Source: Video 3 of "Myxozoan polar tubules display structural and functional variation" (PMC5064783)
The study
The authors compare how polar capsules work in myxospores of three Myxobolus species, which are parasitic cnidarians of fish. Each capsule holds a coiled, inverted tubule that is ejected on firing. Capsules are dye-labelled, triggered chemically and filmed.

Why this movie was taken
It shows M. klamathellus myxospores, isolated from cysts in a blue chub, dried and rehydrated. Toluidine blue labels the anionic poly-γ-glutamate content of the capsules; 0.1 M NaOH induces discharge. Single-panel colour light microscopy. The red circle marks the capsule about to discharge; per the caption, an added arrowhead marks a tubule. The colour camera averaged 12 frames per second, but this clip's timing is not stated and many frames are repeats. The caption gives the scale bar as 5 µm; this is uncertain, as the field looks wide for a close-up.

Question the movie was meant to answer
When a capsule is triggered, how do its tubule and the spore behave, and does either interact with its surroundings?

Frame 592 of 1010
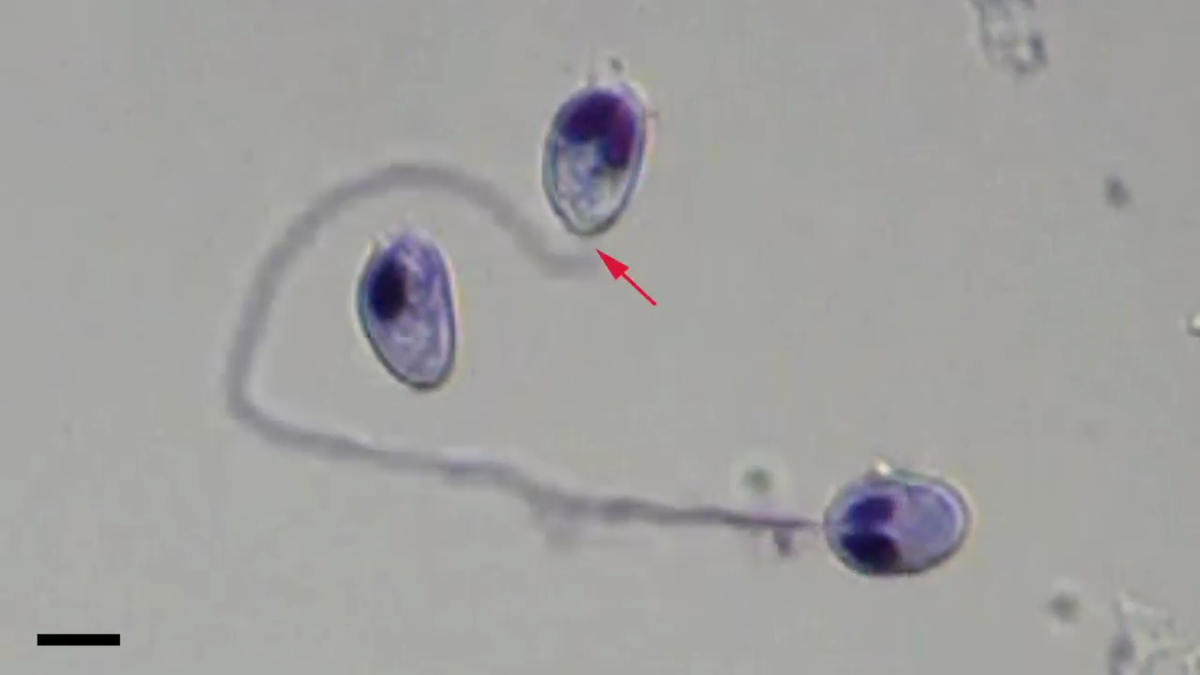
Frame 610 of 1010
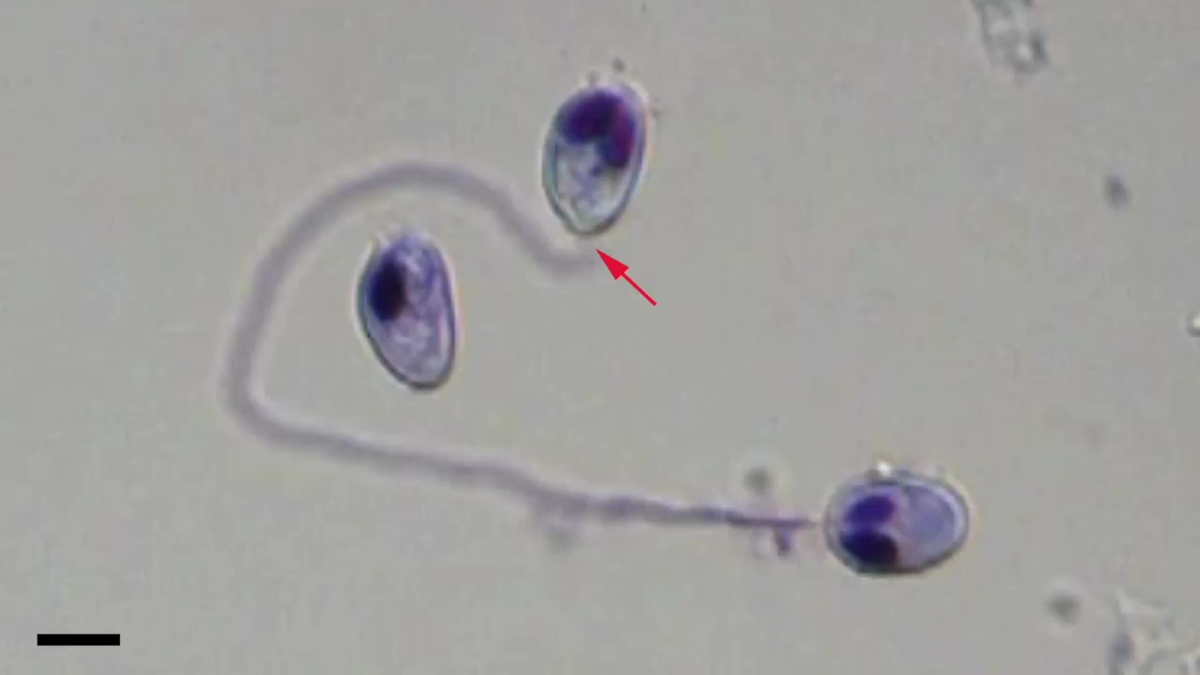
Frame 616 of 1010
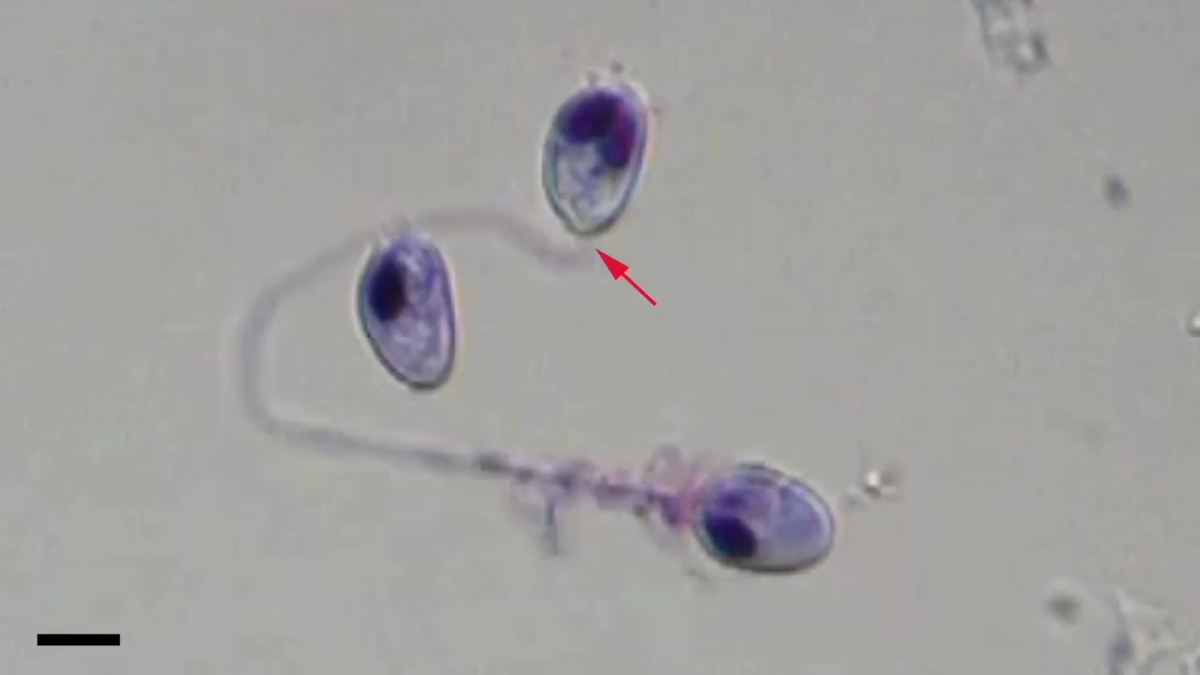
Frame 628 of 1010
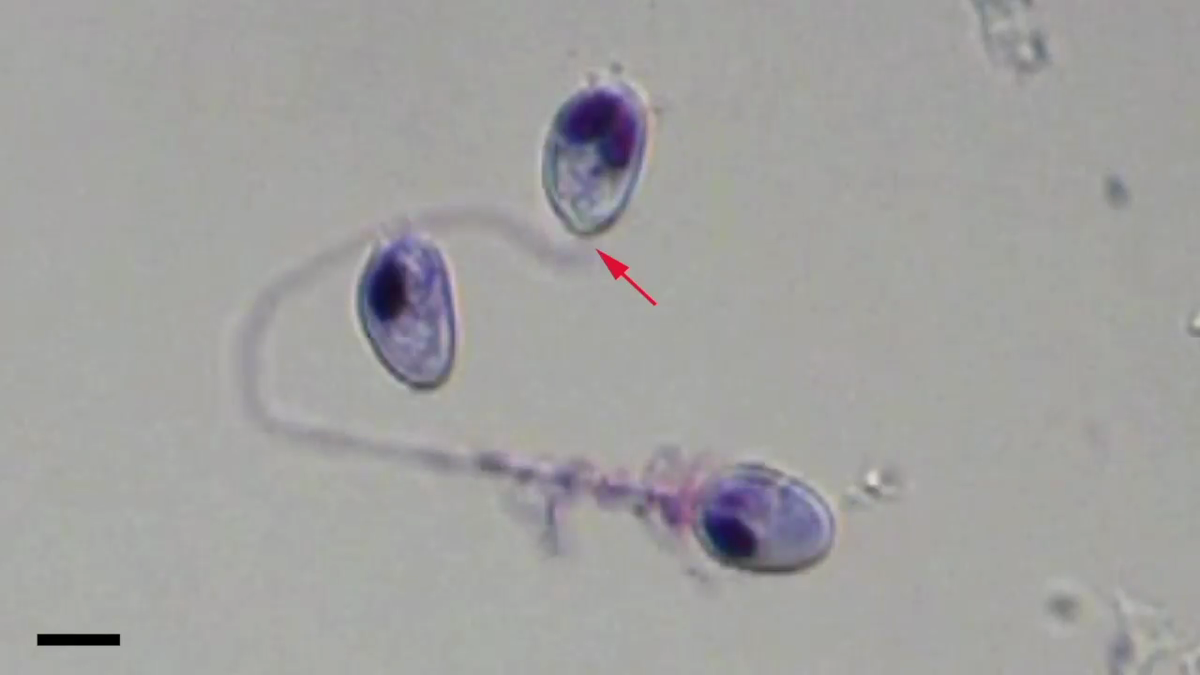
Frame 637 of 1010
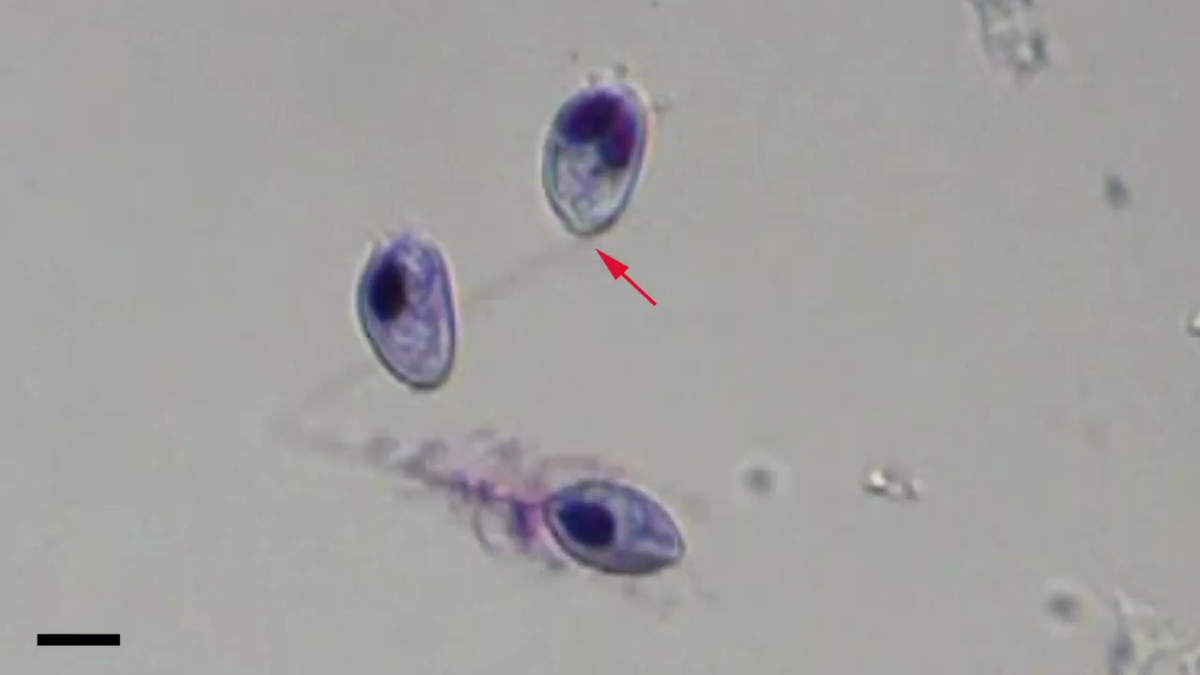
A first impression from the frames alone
Leakage and contraction begin together at the same proximal stretch. The first straightening near the spore (592) coincides with a small side patch on that stretch and a further loss of capsule stain. Larger pulls (616, 637) coincide with prominent metachromatic tufts there, while the distal loop is still curved and smooth. Inference: outflow through the proximal wall or base could depressurise the tubule and let its stretched wall recoil, so release would trigger contraction. The reverse, contraction squeezing contents out, is equally possible because both change in single steps.

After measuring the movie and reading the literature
Parasite thread leaks and shortens together near base
In both fired threads measured from one fish parasite, the first leak of stored contents near the base came in the same camera step as a shortening of that same stretch, but one thread of a related species shortened without any visible leak, so leakage is not always needed for contraction.

What cannot be told comes first: the order of leak and contraction. Both fall within one camera step in 2 of 2 Myxobolus klamathellus tubules, and nothing here measures or changes pressure, so the proposed trigger is untested.

The spore fires a hollow tubule that turns inside out, fills with stained polyanion, then shortens. The first reader saw leakage near the base and contraction starting together on one stretch. That is confirmed. The clip consists of held camera images. At frame 591 two stained patches appear beside the proximal tubule; the proximal contour falls from 646 to 619 px while the part beyond the distal kink stays near 505 px. The fired capsule loses stain relative to its neighbour, 0.65 to 0.53, though the neighbour's box also dips as the spore moves.

A second tubule, in Video 2, repeats this. Length is 948 and 946 px, then 924 px in the step in which tufts first appear. Small wiggles used as natural marks place nearly all of that shortening in roughly the first third; two control steps give 0-4 px. The next step is graded: about 8% proximally, 4-6% in the middle, 2-3% distally. Against a simple trigger, stain beside the tubule then rose slightly while length held at 924-925 px. An unconstrained matching was noisy, and the weakest-prior warp overshot locally.

The cause does not extend to all three species. One of one M. cerebralis tubule straightens and shortens by 15% with no stain appearing beside it, which is among the reader's own refuting outcomes. One of one M. shantungensis tubule seems to draw back before obvious release at frame 135, but bending, focus and faulty tip detection weaken that case. Video 1 was too small to time.

The simplest account, an inference, is that a stretched elastic wall relaxes after eversion, with pore opening coupled to it and contraction expelling the rest. Leakage as a local trigger in M. klamathellus remains possible, at about 20%.

The source paper reports most of this: stage II is contraction and proximal release starting together, pores lie in a spiral heaviest proximally, and M. cerebralis is used to argue that contraction needs no pressure release through openings. What is left, not found there or in the passages opened elsewhere, is that the first shortening lies in the leaking stretch, in 2 of 2 tubules. That is a modest refinement, which the authors' 200 frames-per-second recordings could test.

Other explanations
1. Leakage depressurises the tubule and releases recoil. For: same step, same stretch, 2 of 2. Against: contraction without leakage, 1 of 1 M. cerebralis; apparent retraction before release, 1 of 1 M. shantungensis; in Video 2 stain kept rising slightly while length held at 924-925 px. About 20% as a M. klamathellus-specific contributor.
2. Contraction squeezes contents out. For: the paper calls stage III a pressure piston; tufts grow with large pulls in both tubules. Against as the start: onset order unresolved in 2 of 2. About 50% as contributor to the large later release.
3. Both follow from completed eversion (pores exposed, full tension). For: little dye escapes before full extension; in Video 2 the tubule is part-extended at 569 and tufts appear only at 637. Against: not tested by any perturbation. About 45% as joint start.
4. Apparent shortening from out-of-plane bending or tracing. For: single-plane images; warp noise up to 4 px in controls. Against: distal segment unchanged, control steps small. About 10%.
5. Compression, overlays, repeated frames. Against: steps are true image changes; B1/B2 and C1/C2 lengths agree within 1 px. Under 3%.
These overlap and do not sum to one.

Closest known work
Nearest: PMC5064783 (source, opened). Same: contraction and proximal release begin together; pressure release judged not required. Left as new: only the regional detail, that first shortening lies in the leaking proximal third or so (2 of 2 tubules).
PMC5566210 (C. shasta polar capsules, passages opened): closed tubule retains dye, and persistent pressure is suggested to stiffen the straight tubule; no leakage-linked contraction in the passages read.
PMC4321713 (Cnidoin elastomer in Hydra, passages opened): elastic protein in capsule wall and tubule; about discharge, not later contraction.
PMC9205923 (nematocyst architecture, passages opened): pressure and elastic energy drive eversion; no contraction after leakage in the passages read.
PMC8684318, PMC9144971: search results only, not opened.

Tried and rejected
Tubule width as a pressure read-out: half-width limited by blur and sampling window, so no pressure test was achieved. Straight-line tip distance in Video 2 failed on curved late states; contour length replaced it. Unconstrained wiggle matching was unstable and was replaced by a constrained warp with controls. Automatic tip detection in Video 4 jumped to debris in several frames; only frames agreeing with the images were used. Main-movie distal length at 615-633 discarded, trace crossed a spore. Video 1 events too small to time. The test the cause needs, leak and length at high frame rate or with altered osmolarity, cannot be run on these files.

